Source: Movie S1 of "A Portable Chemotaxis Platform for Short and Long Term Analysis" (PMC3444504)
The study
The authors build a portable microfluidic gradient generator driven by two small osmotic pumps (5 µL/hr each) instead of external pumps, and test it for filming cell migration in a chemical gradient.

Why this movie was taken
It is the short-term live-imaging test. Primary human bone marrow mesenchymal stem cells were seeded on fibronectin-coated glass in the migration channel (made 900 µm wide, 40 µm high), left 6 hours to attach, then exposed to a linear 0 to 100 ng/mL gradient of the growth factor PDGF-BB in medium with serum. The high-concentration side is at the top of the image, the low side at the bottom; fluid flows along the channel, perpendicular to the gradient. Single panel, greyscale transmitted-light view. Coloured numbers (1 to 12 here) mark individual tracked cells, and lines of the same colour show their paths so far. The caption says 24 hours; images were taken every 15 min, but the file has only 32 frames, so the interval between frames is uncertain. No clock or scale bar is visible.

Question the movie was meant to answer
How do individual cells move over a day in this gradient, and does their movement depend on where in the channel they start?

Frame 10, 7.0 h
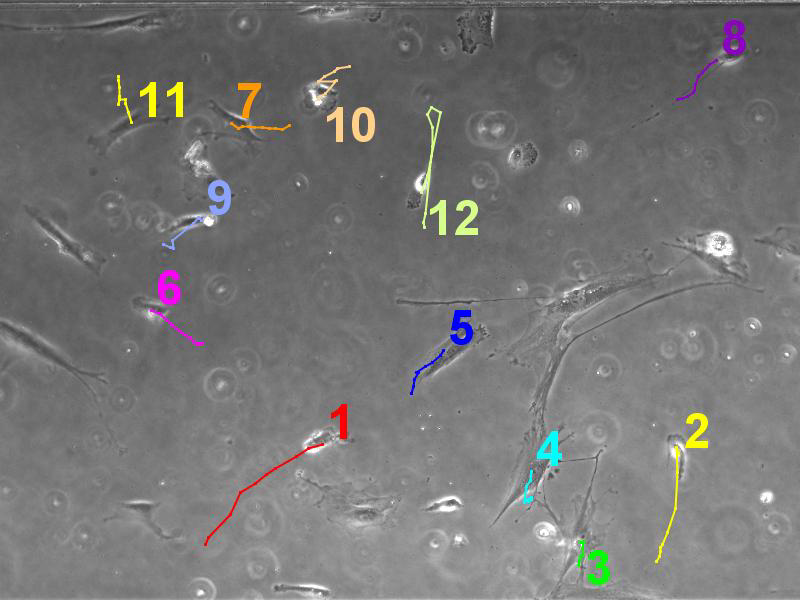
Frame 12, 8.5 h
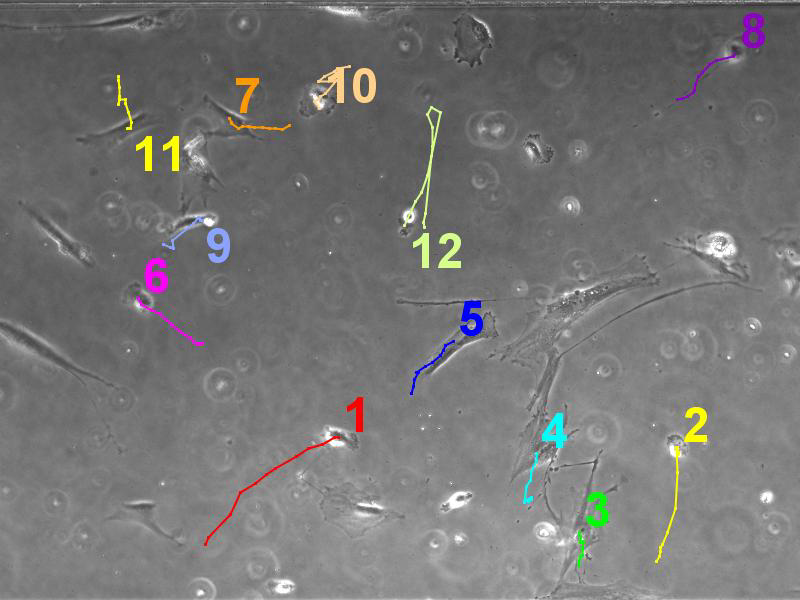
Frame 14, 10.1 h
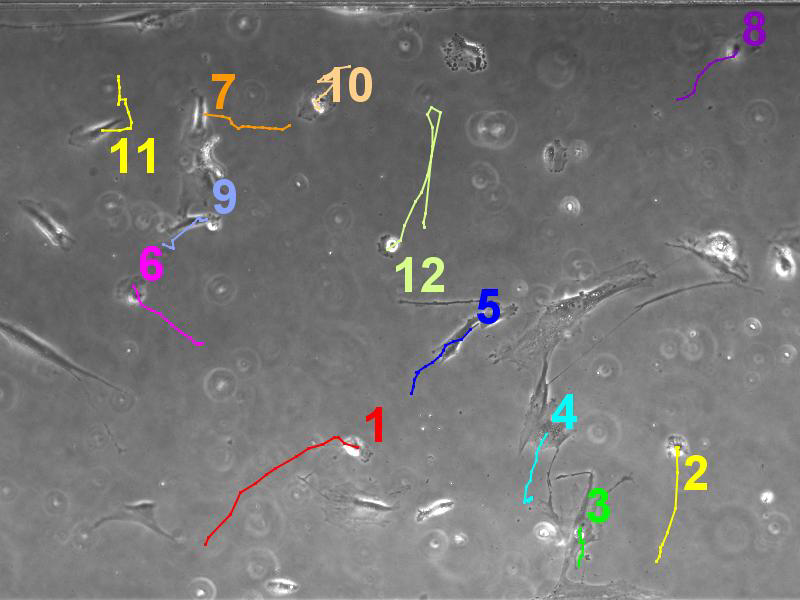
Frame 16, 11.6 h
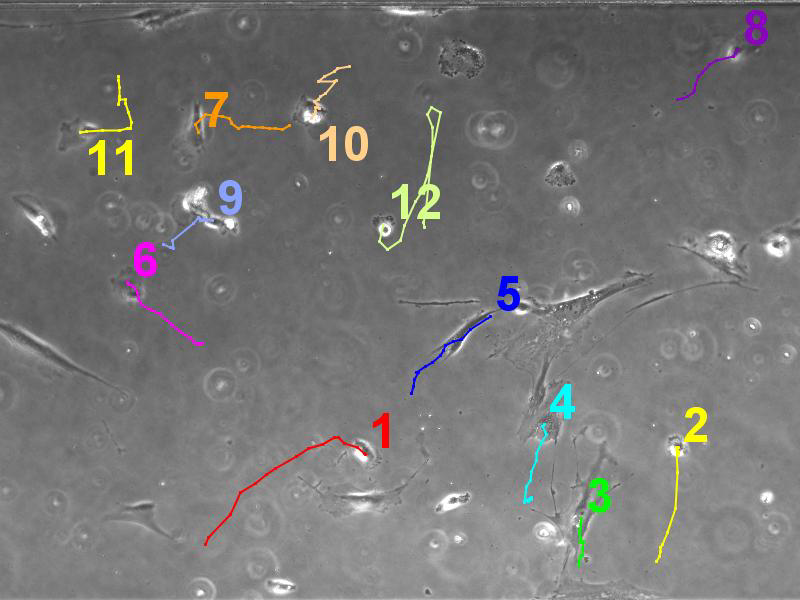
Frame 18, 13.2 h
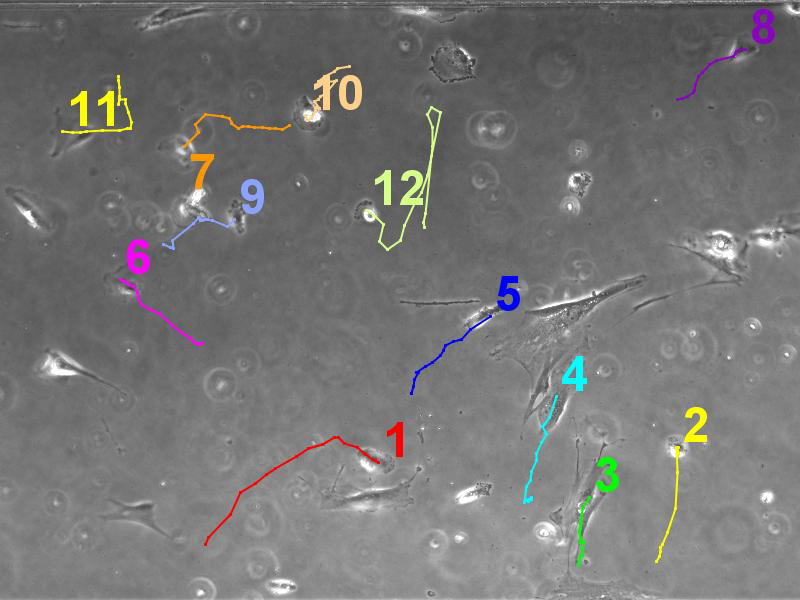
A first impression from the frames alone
One cell changes direction in two ways: spindle collapse, then migration of the ruffle around a compact body. Seen: at 6.2 h the long spindle collapses, the PDGF-facing end withdraws and the body snaps to the downgradient end. Later, as a compact body with one ruffle, the cell makes a U-turn while the ruffle moves from the downgradient side to the flank (10.8 h) and then the PDGF-facing side (11.6 h). Inference: shape may set how a cell repolarizes. A spindle must release an end, whereas a compact cell can move its front around a continuous edge. That would make compact cells better able to correct direction. Repolarization by front turning is known in other cells; the switch within one cell is the part worth testing.

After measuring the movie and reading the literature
One stem cell reverses two different ways
In one 24-hour film a migrating stem cell first reversed by letting go at one end of its long body, then, after rounding up, made a U-turn as its ruffled front shifted around it; one cell shows both, and other cells show that a long shape does not force the first kind of turn and a round shape does not steer better.

What is missing comes first. There is no second movie, no PDGF-free control, no molecular reporter and too few cells to test whether shape controls turning. The two-mode sequence is seen in one cell.

In that cell it is real. Cell 12 begins as a long spindle. Its lower end lets go and the body jumps up the PDGF gradient (frames 3-4). Later, between frames 8 and 9, the upper end lets go and a small round body appears about 65 px lower, with a fan-shaped ruffle where the old lower tip was. The former tail became the front. Only one of these two collapses reversed the cell.

Now compact, the cell makes a U-turn. Its ruffle lies down-left in frames 9-11 (239-249 degrees), on the left flank at frame 14 (170) and on the PDGF side at frame 16 (102). Body direction changes with it: mean cosine 0.95, better than every shifted control. The ruffle fits the previous step nearly as well, so leading is not shown. At frame 15 it has two lobes. Sliding and splitting are equally good readings.

A second cell (no. 24 in Fig. 3A) also rounds up and then turns repeatedly with its ruffle shifting. But its ruffle-step agreement (0.75) does not beat shifted controls (19% do as well). It is support by eye, not proof.

The general interpretation mostly fails. Of three elongated turns scored, one used end release; cells 11 and 7 used side branches. Compact cells did not correct direction better: 15 of 28 steps were up-gradient in two cells, with net gains of -26 and +14 px, and compact cells 2 and 6 stalled. At least five cells shorten in the first third of the film, so shape is mixed up with time.

The paper draws this track (cell 21, Fig. 3A) and calls upper-half motion random, without mentioning shape or turning mode; S3-S7 add nothing on turning. The nearest work, PMC7153896, already describes both kinds: compaction and repolarization to the opposite end on lanes, and redirected or competing lamellipodia in unconfined cells. Less elongated transformed fibroblasts are less directional (PMC8880509), against the reader's prediction.

What is left as new is small: both known kinds of turn in one free stem cell. A blind census of turns against shape in many cells, at minute intervals, would decide whether shape matters.

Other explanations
1. Ruffle splits and the upper lobe wins, rather than a sliding front. For: two lobes in frame 15 and in no. 24 at f11-12. Against: one arc over the left flank at f14. About 50:50.
2. PDGF-guided correction. For: cell 12's U-turn ends up-gradient. Against: its spindle reversal and f9-14 travel went down-gradient; compact up-gradient steps 15 of 28 in two cells; the paper finds random motion in this half. About 15%.
3. Compaction with time or stress, making shape and time inseparable. For: cells 1, 2, 6, 12 and no. 24 all shorten by about f11; objects with AR>3 fall from 0.23-0.35 (f1-7) to 0.12-0.20 in most later frames, but 0.27 at f13 (crude). Against: viable cell numbers and mean aspect ratio hold over 72 h (Fig. S6, S3B; the latter without PDGF), different runs. About 35% as a contributor.
4. Contact. The lower end touched a neighbour at f1; none touches at the U-turn. About 5%.
5. Overlay or tracking artefact: excluded for body motion, limits ruffle detail only.

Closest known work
Nearest: PMC7153896 (passages opened). MDA-MB-231 cells on fibronectin lanes lose their front, compact and repolarize to the opposite end; it states that unconfined mesenchymal cells generally redirect existing lamellipodia or show several competing ones. Same two kinds of turn. Left as new: both kinds in sequence in one unconfined stem cell (n = 1).
PMC11062138 (review, passages opened): long-lasting rear protrusions raise the chance of reversal on lanes; like the spindle reversal.
PMC5436877 (passages opened): melanoma lamellipod competition gives persistent, random or oscillating behaviour.
PMC8595366 (passages opened): neutrophils often steer the existing front in a U-turn; weakly polarized cells reverse more. Other cell type.
PMC8880509 (passages opened): less elongated transformed fibroblasts migrate faster with less directionality; runs against the reader's prediction, though not a chemotaxis test.
PMC7164671 (searched by word): no turning modes found.
Fibroblast branch-and-pivot turning is recalled; searches (14, 22) did not return that paper, so a lead only.

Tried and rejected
Automatic halo centring gave a meaningless ruffle angle at f13 (R 0.07); replaced by hand centring, which is a subjective step. The empty-field control failed: random spots reached 66 dark pixels at the 90th percentile, above the ruffle count, because they landed on other cells and texture; ruffle identity rests on the visible lamella. The ruffle-versus-step test passed for cell 12 but not for no. 24, and gave no evidence that the ruffle leads; shifted controls are few and steps autocorrelated. Cell 9 turns while compact but is too confused with its neighbour to score. Turn scoring was by eye, not blind, and not a full census. Population shape counts are crude because overlays remove cells.

